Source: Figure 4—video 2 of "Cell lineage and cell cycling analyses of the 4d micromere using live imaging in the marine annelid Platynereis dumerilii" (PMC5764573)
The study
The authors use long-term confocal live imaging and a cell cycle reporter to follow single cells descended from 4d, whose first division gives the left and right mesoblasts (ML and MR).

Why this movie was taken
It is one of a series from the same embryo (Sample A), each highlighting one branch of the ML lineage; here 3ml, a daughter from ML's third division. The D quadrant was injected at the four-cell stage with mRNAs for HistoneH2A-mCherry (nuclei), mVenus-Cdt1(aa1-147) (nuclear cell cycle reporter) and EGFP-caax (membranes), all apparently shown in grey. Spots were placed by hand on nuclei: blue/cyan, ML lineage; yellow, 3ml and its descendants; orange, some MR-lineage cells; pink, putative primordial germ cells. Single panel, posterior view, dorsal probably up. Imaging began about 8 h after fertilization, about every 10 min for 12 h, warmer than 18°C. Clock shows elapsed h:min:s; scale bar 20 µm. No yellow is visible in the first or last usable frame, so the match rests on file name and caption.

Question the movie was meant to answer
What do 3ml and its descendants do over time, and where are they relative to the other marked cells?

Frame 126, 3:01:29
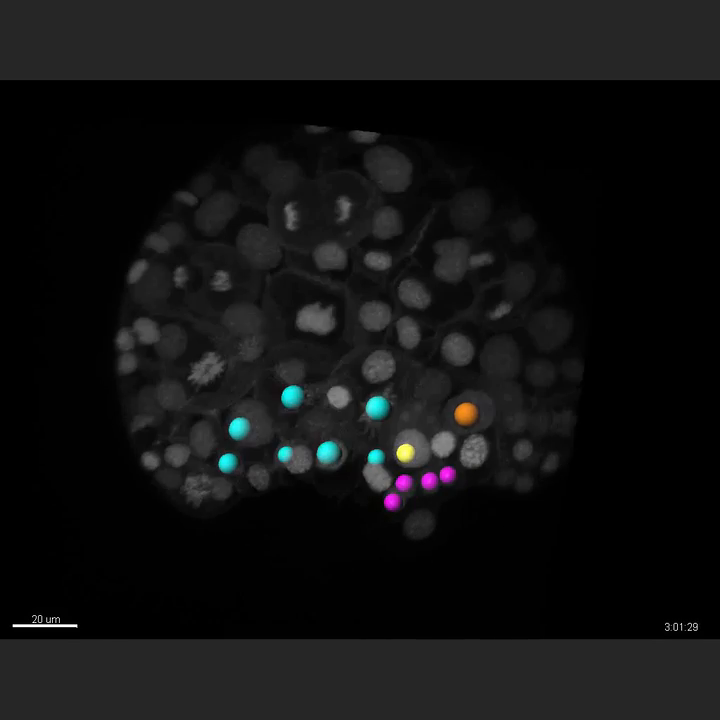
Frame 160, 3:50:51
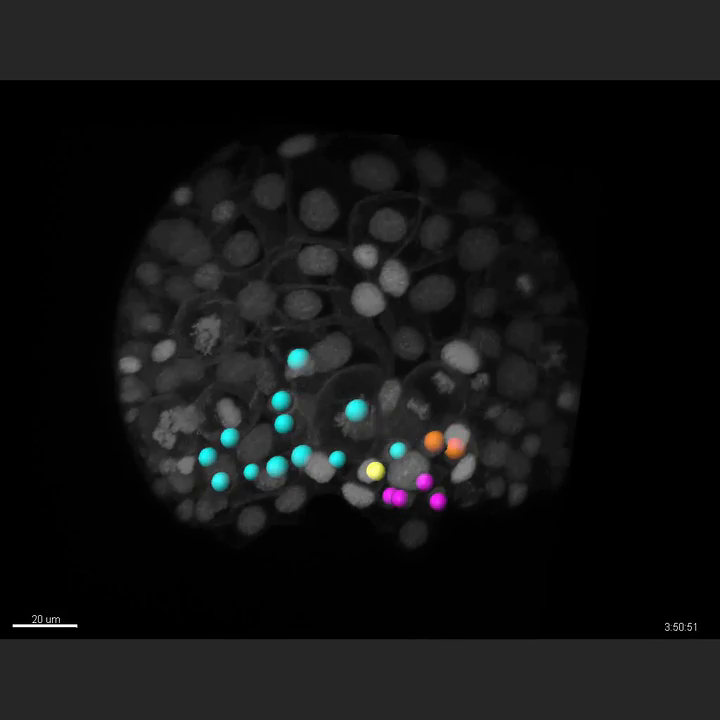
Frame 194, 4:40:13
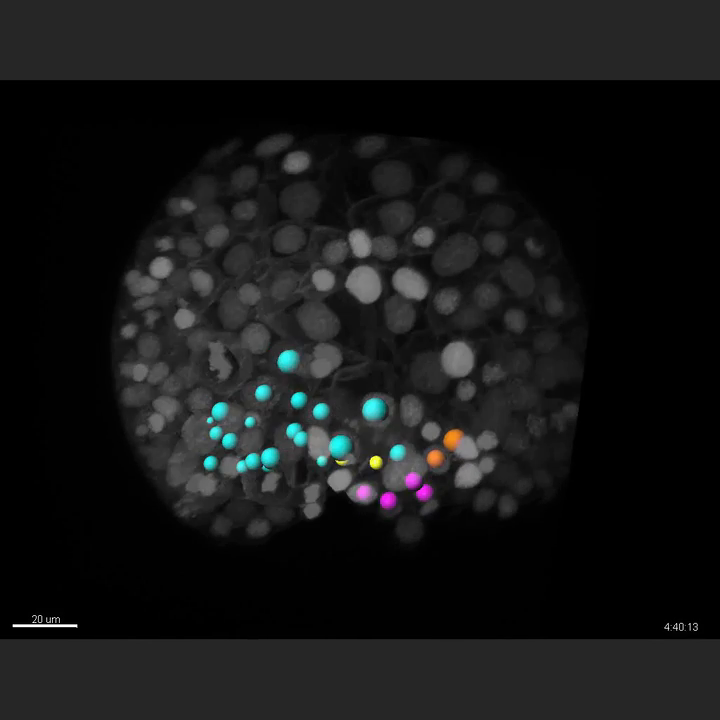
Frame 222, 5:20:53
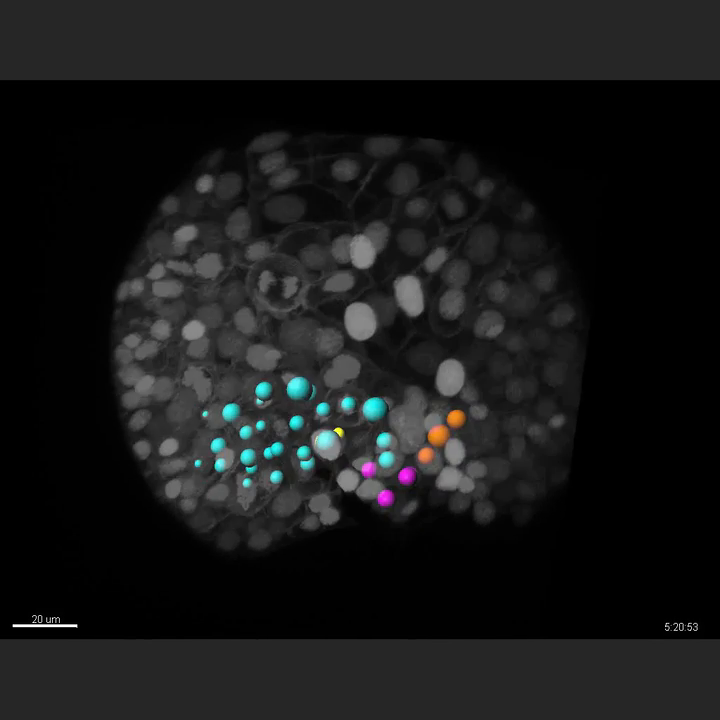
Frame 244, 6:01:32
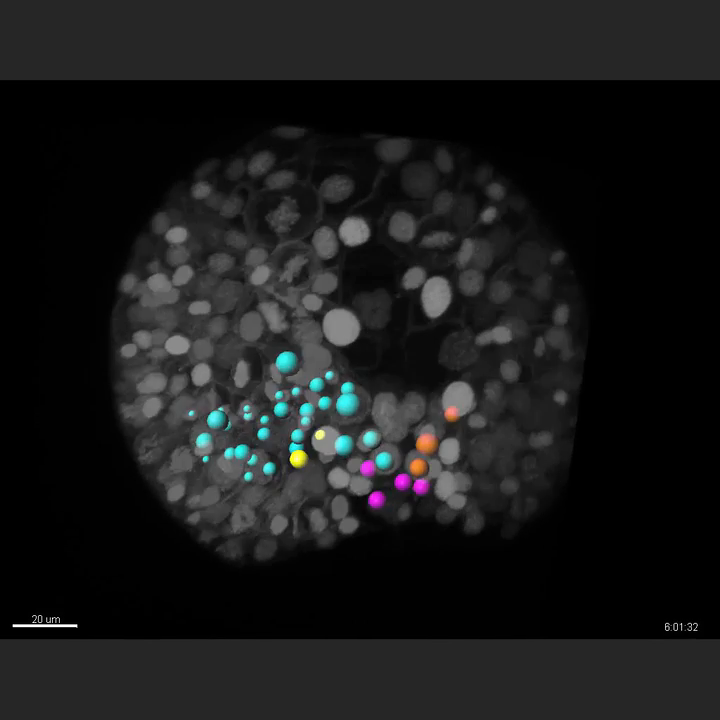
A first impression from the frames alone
3ml and 4ml end long, different-length first cycles together. 3ml is born by about 0:10 and 4ml by about 0:42, yet both are single at 4:14 and doubled by 4:22. An age timer started at birth would be expected to keep them about 30 minutes apart. Loss of the offset suggests a shared release, such as a local signal, an embryo-stage clock or zygotic activation of a limiting regulator. Chance is possible with only two cells. The notes record the timing but do not draw out what it says about the timer.

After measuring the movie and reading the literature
Two worm precursor cells first divide together
In one traced marine worm embryo, two sibling precursor cells born half an hour apart first divide within the same ten-minute imaging interval about four hours later; the authors' own family tree already draws this, and one pair cannot show that a shared signal released them.

The tests that a shared release needs could not be run. There is no second embryo with 3ml and 4ml traced, the right-hand partners are unmarked, and the two nuclei cannot be separated in the raw projection. What follows rests on one pair in one embryo.

The left mesoblast buds off a series of blast cells: two putative germ cells, then the small 3ml and 4ml, then segment founders from 5ml on. The first reader saw that 3ml and 4ml, born half an hour apart, divide together, and inferred a shared release.

The timing is there. The movie is a series of stacks about ten minutes apart. 3ml appears at stack 1 and 4ml at stack 4; both are single at stack 25 and double at stack 26, and the lateral view agrees for 3ml. The spots were placed by hand, so an error of one stack is possible.

The authors already plot this. Their lineage tree sets both divisions at the same height (Fig. 7A; Fig. 8A). The passages I read do not comment on it, and the three-sample comparisons cover other cells.

The inference is weaker. It assumes that age timing would give siblings equal cycles. In this movie the first cycles of 3ml to 7ml last 25, 22, 11, 5 and 5 intervals. The birth offset is lost in three of four successive pairs; in two of them the later-born cell divides first. So 3ml and 4ml are not alone in losing it, and cell-specific cycle lengths would produce the pattern with no common trigger. One pair went the other way: 6ml and 7ml keep their offset, as an age timer predicts.

Size is a possible reason for unequal cycles. The paper describes 3ml and 4ml as small, the small 8ML also cycles slowly, and small embryonic cells cycle more slowly in C. elegans. I measured no volumes, so this is untested.

An embryo-wide release would have to spare 5ml, 6ml and 7ml, all of which divided earlier. The two 4ml daughters, born together, divide about 70 minutes apart next time, so cells of this clone are not held in step. In favour of a release, one daughter of 3ml and one of 4ml divide about one stack apart. A release restricted to 3ml and 4ml is therefore not excluded.

The co-division is seen. Its cause is not, and one pair cannot separate a shared trigger, cell-specific cycle lengths and chance.

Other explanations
(1) Shared release of 3ml and 4ml by a stage clock, local signal or zygotic regulator, about 15%. FOR: offset 3 -> 0 in 1 of 1 pair; the next traced division of one 3ml daughter and one 4ml daughter are about 1 stack apart (36.9 and 38.2). AGAINST: an embryo-wide release would have to spare 5ml, 6ml and 7ml, 3 of 3 of which divided earlier; the two 4ml daughters, born together, divide about 7 stacks (70 min) apart next cycle (38.2 and 45.2). The second 3ml daughter is lost at about 39.3, so its sister comparison is untestable. (2) Chance with equal mean cycles plus scatter, about 10%: the 70 min sister gap shows that scatter of tens of minutes occurs (n=1 sister pair); a same-interval match would be of order one in ten (rough inference). (3) Spot placement error of about a stack, about 10%: exact coincidence would weaken, but most of the 30 min offset would still be lost. (4) Splice, repeat or clock jump: rejected, stacks 24-27 are regular.

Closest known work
Nearest: PMC5764573 (source; opened). Same cells and embryo, same tree with the two divisions level; the passages I read do not comment on it. It also reports later synchronisation of out-of-phase 7ml and 8ml sub-lineages, a related kind of observation. Left as new: only the explicit offset arithmetic for five blast cells, read from data they plotted. PMC4309120 (opened, passages): C. elegans cycle duration rises as cell volume falls, with lineage-specific powers; supports size- or lineage-set cycles, different animal, no such pair. PMC3724503 (Crepidula 4d) and PMC2676505 (Ilyanassa division chronology): abstract openings only, not read for blast cell timing.

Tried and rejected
Splice, repeated stack or clock jump near frames 174-188: rejected. Direct mitosis check in raw fluorescence: neither nucleus separable. Replication in Samples B/C: not traced, not attempted cell by cell (Sample B viewed; C decoded only). Automated spot counts after stack 28 are unreliable through overlap, so later divisions come from the tree. A strictly graded fall in cycle length with birth rank: not upheld, 6ml and 7ml are equal. Literature searches for annelid blast cell first-cycle timing returned nothing closer.

